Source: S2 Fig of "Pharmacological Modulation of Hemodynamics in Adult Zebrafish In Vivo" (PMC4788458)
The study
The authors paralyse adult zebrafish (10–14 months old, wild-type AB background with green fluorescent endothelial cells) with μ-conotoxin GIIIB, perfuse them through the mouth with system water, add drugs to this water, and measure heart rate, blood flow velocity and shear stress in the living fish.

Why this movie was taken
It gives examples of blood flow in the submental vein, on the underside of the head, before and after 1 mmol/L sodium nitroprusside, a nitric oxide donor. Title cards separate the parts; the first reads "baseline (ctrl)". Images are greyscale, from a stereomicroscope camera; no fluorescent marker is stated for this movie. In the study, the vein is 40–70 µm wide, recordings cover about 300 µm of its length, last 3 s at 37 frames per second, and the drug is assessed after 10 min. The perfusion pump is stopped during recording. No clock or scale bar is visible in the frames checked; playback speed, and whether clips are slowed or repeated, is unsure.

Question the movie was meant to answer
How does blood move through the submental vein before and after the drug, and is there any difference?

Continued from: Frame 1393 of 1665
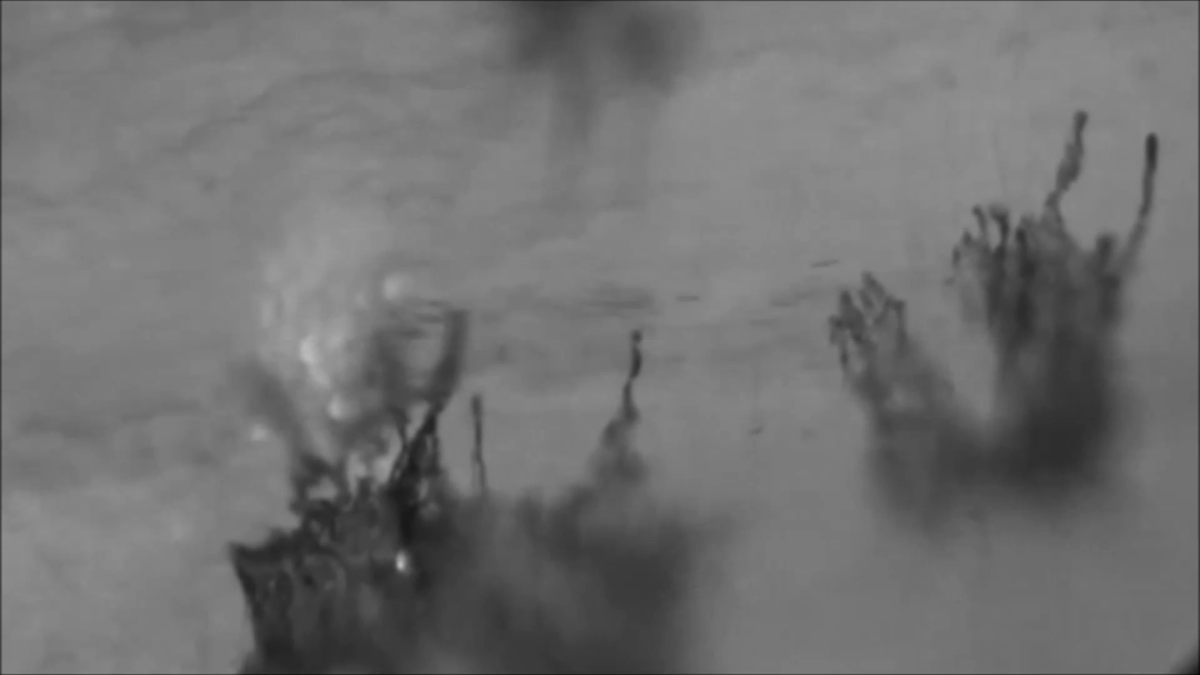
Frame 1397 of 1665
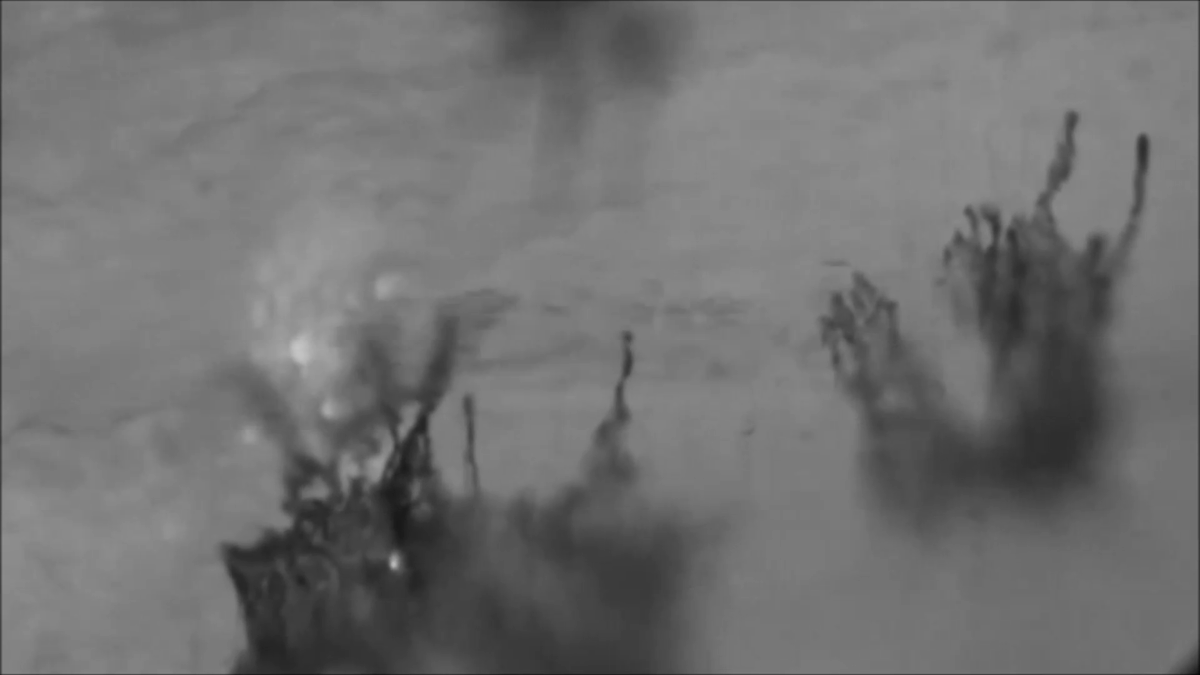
Red cells are still passing along the resting vein, and nothing suggests that its flow has changed. Clustered strokes just short of a pigmented arm are replaced by strokes beyond it, and a new chain appears between the tufts. This fits cells continuing toward the second tuft, as they did earlier in the recording.

Meanwhile the melanophores in both tufts shift sideways together, along the vein and by less than a hundredth of the field's width, without bending. A small dark mark outside the vein shifts with them, so it is probably fixed in the tissue. The pigment cells therefore did not move themselves.

This is the latest swing of a sway that has reversed about every three frames through much of the recording. If the clip covers about three seconds, that is some nine cycles a second or more, far faster than the roughly 100 to 180 beats a minute of adult zebrafish at 24–32 °C (PMC7219707). Vibration of the preparation or camera is therefore likelier than one tug per heartbeat. The pause after the step is probably a held camera image rather than arrested flow. Either way, red-cell velocity should be measured relative to the melanophores.

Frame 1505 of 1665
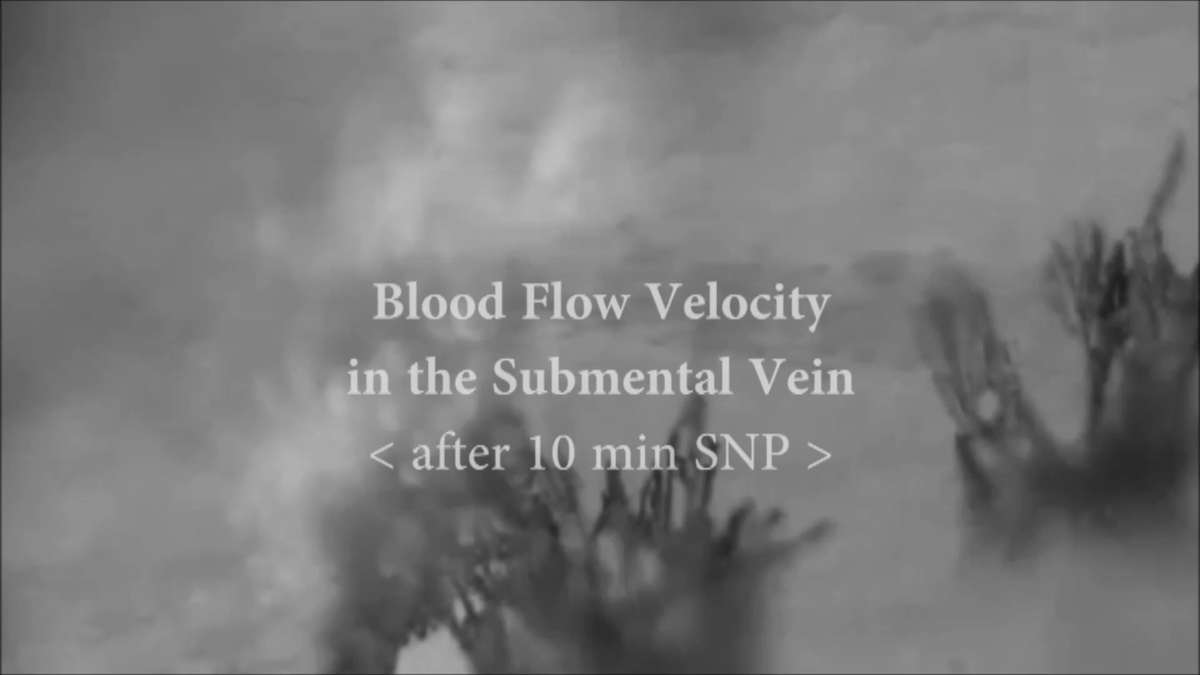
The circulation has now had ten minutes of nitroprusside, according to the title, and the drug's onset went unseen. In that time the donor in the mouth water could act locally at the gills or enter the blood there. Nitric oxide would then probably raise cGMP in vascular smooth muscle within minutes, so a response could be established by now.

The two melanophore groups reappear in much the same arrangement beside the vein's expected path, so this is probably the same site, somewhat displaced. The nearer group now shows many short, splayed arms where single slender ones stood out before. Because focus and position have also changed, this is not safe evidence that melanosomes moved or that the drug acted on pigment cells.

Faint dark patches lie along the vein's path near the second group and may be red cells. This single view, still fading in, shows neither their velocity nor a reliable calibre, so any drug effect remains open.

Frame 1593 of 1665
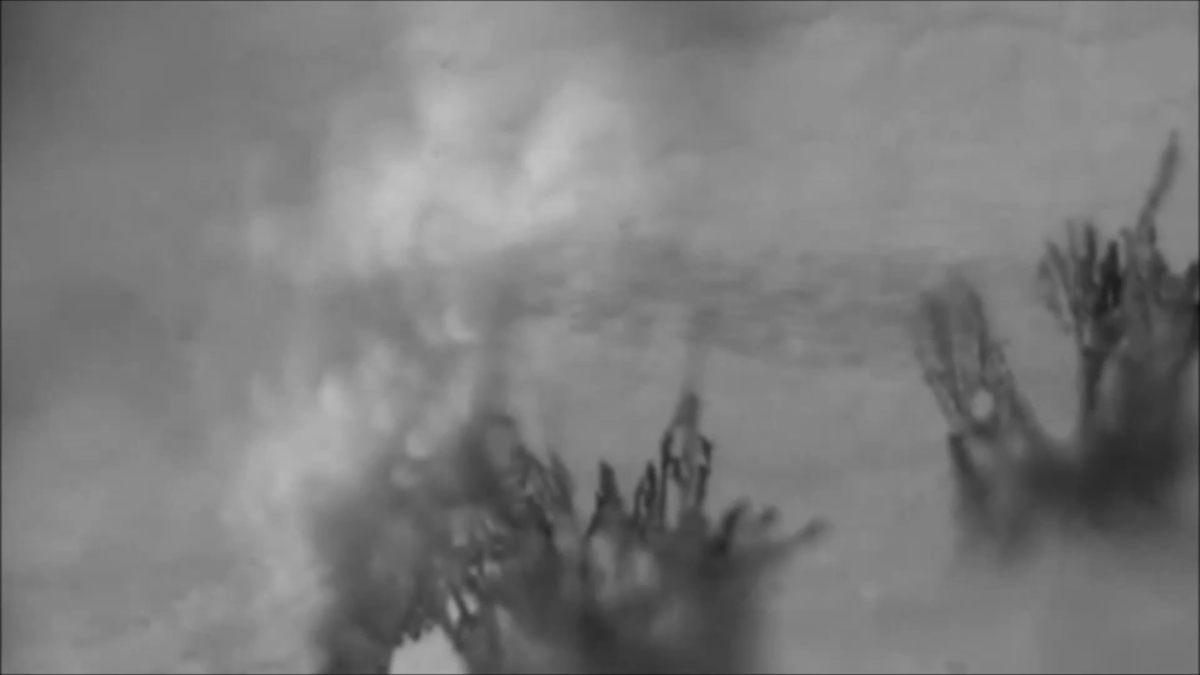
Blood is still flowing through the submental vein after ten minutes of nitroprusside, so the nitric oxide donor has not stopped venous return. Dark flecks and short strokes fill the vein between the two melanophore groups and take a new arrangement at each view, while the pigmented arms drift only slightly, together. This supports reading the earlier faint patches as red cells.

The cells now occupy a band about a quarter broader than at baseline and more crowded, with a fairly clear border on the side of the nearer melanophores. Nitric oxide could do this by relaxing the venous wall or letting more blood in through dilated arteries. The changed focus and position could also do it, by revealing more cells, so dilation is not established. The band keeps its width through the clip.

Unlike at baseline, no consistent advance of the cells can be recovered between views, so direction and velocity are open here: crowding, faster flow or poorer focus could each hide it. The strokes are only slightly longer relative to their thickness than before, which gives no sign of a large acceleration, though focus limits this too. Shear stress is equally open, since it depends on both velocity and calibre.

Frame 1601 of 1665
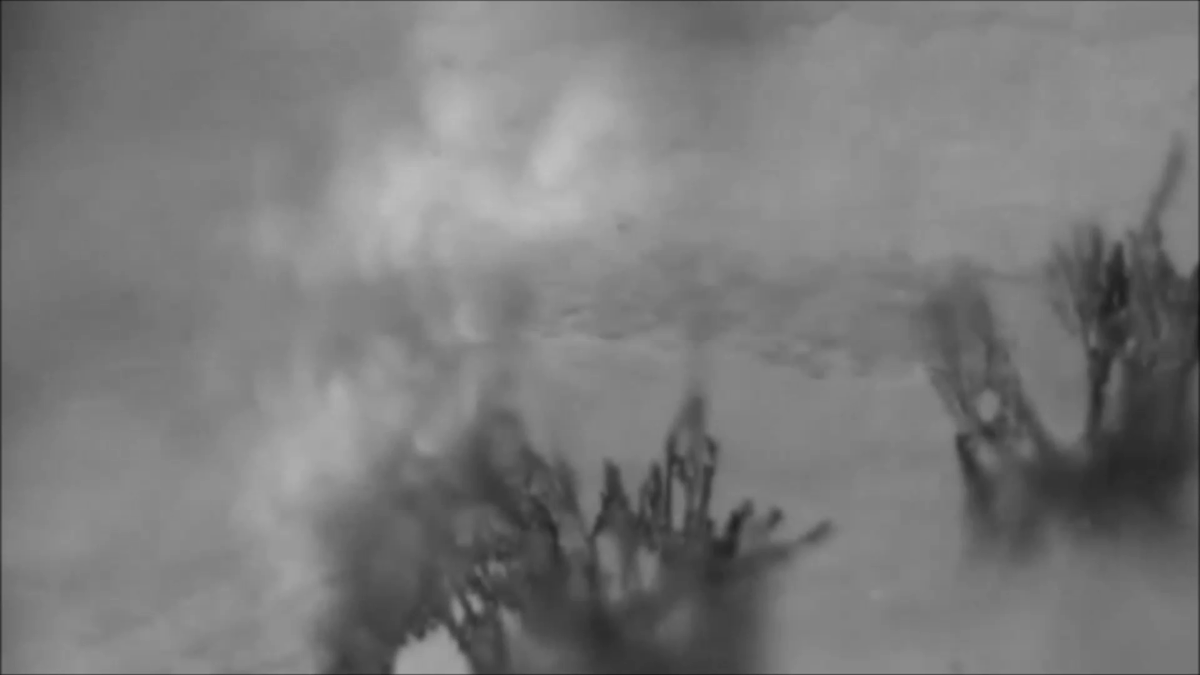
The tissue around the vein is jolted and comes back while blood keeps flowing under nitroprusside. Both melanophore groups shift together along the vein by about 3% of the field's width, then return almost to where they began within a few frames, without changing their spread, so neither pigment transport nor vessel relaxation explains it. Which arms are sharp also changes, so the tissue probably tilts or moves in depth as well.

The jolt stands alone in this recording so far, much larger than the small sway around it, so it does not look like one of a regular series of heartbeats. Similar brief jolts occurred in the baseline before isoprenaline, so nitroprusside is not needed to produce them. Outside vibration or a residual muscle twitch are possible causes.

Red cells take a new arrangement at each view: strokes lie nearer the second group during the shift, and crisp flecks line the border beside the first group afterwards. None can be followed. The band occupied by moving cells is about as broad after the jolt as before it, so the jolt does not account for that breadth, but a baseline at matched focus would still be needed to call it dilation.

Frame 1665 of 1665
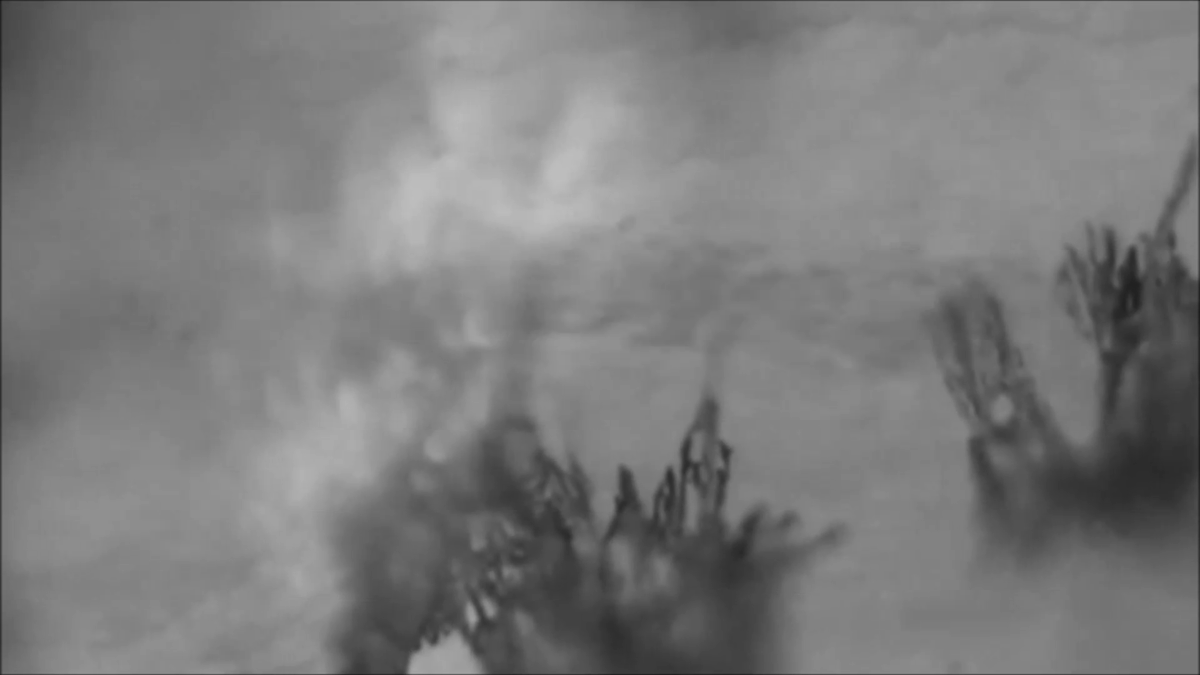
Blood is still flowing through the submental vein at the end of the nitroprusside recording. Red-cell strokes and flecks keep rearranging between the melanophore groups, with no lasting stop, so the heart probably still sustains venous return.

The tissue sways back and forth along the vein, reversing about every three frames, with a slight net drift and larger swings near the end. As at baseline, this is too fast to be one tug per heartbeat if the clip lasts about three seconds, so vibration is likelier, and it gives no heart rate. The outer arms of the nearer melanophores blur while part of the second group sharpens, so the tissue probably tilts too.

The cells along the vein's border lose about a fifth of their contrast late in the clip, although drug exposure has barely changed. Depth can therefore alter how crowded the vein looks. The width of the moving band stays almost constant through this fading, however, so its breadth is the sturdier observation and dilation remains possible, not proven.

Flow persists before and after the donor, but these views establish no difference in velocity or shear. Nitric oxide's effect must come from cells tracked frame by frame against the melanophores.

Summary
The heart drives red cells through the submental vein, a low-pressure vessel returning blood from the head. μ-Conotoxin stills skeletal muscle, and mouth perfusion delivers oxygen and drug.

In the untreated control (frames 329–473), red-cell grain advanced from the dense pigment patch past the forked melanophore arms, slower along one border than in midstream. Ten minutes later (581–729) it moved the same way in a band of equal width, perhaps a fifth slower, though uneven frame spacing makes this insecure.

A separate series (820–1149) compared a baseline with ten minutes of isoprenaline, a beta-adrenergic agonist. Red cells became longer streaks, probably because they moved faster, and melanophore pigment probably spread.

Before nitroprusside (1237–1397), sparse strokes travelled from the first melanophore group toward the second. After ten minutes of drug (1505–1665), cells kept rearranging within a broader, more crowded band, but their advance could not be followed. The tissue swayed rapidly in both recordings and jolted at 1597. Venous return continued throughout; its pulsatility was never resolved.

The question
The movie, sampled every third frame, answers this partly. Blood moves through the vein both before and after nitroprusside, without a lasting stop. Its direction is clear in both control clips and in the nitroprusside baseline, where cells advance about 0.8 of the moving band's width every three frames.

Whether nitroprusside changes velocity is not answered, because no consistent advance could be recovered after it. Strokes are only slightly longer than before, with no sign of a large acceleration. The moving band is about a quarter broader, and keeps that width as focus drifts within the clip; this fits dilation, but focus and position differ from baseline. Shear stays open. By contrast, the streaks lengthen from about two to three and a half times their thickness with isoprenaline, so a strong flow change probably can show itself in this kind of recording.

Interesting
Isoprenaline probably speeds the blood and disperses melanosomes in the same fish, two likely beta-adrenergic outputs. Confidence is moderate for speed, if exposure was fixed, and low to moderate for pigment, because focus changed. Focus-matched recording with heart rate, a beta-blocker and vehicle would test whether both depend on beta-receptors.

The vein looks broader after nitroprusside. A relaxed wall or greater inflow could do this. Confidence is low to moderate, because depth can change which cells are seen. The labelled endothelium, imaged through the vein's depth with vehicle-treated controls, would give calibre directly.

The tissue sways in recordings with and without drug, reversing about every three frames. If clips last about three seconds, this is nine cycles a second or more, faster than the roughly 100 to 180 beats a minute of adult zebrafish (PMC7219707), so vibration is likelier than a heartbeat. Confidence is moderate, since playback speed is uncertain. Recording the heart and a fixed object alongside the melanophores would separate the two.

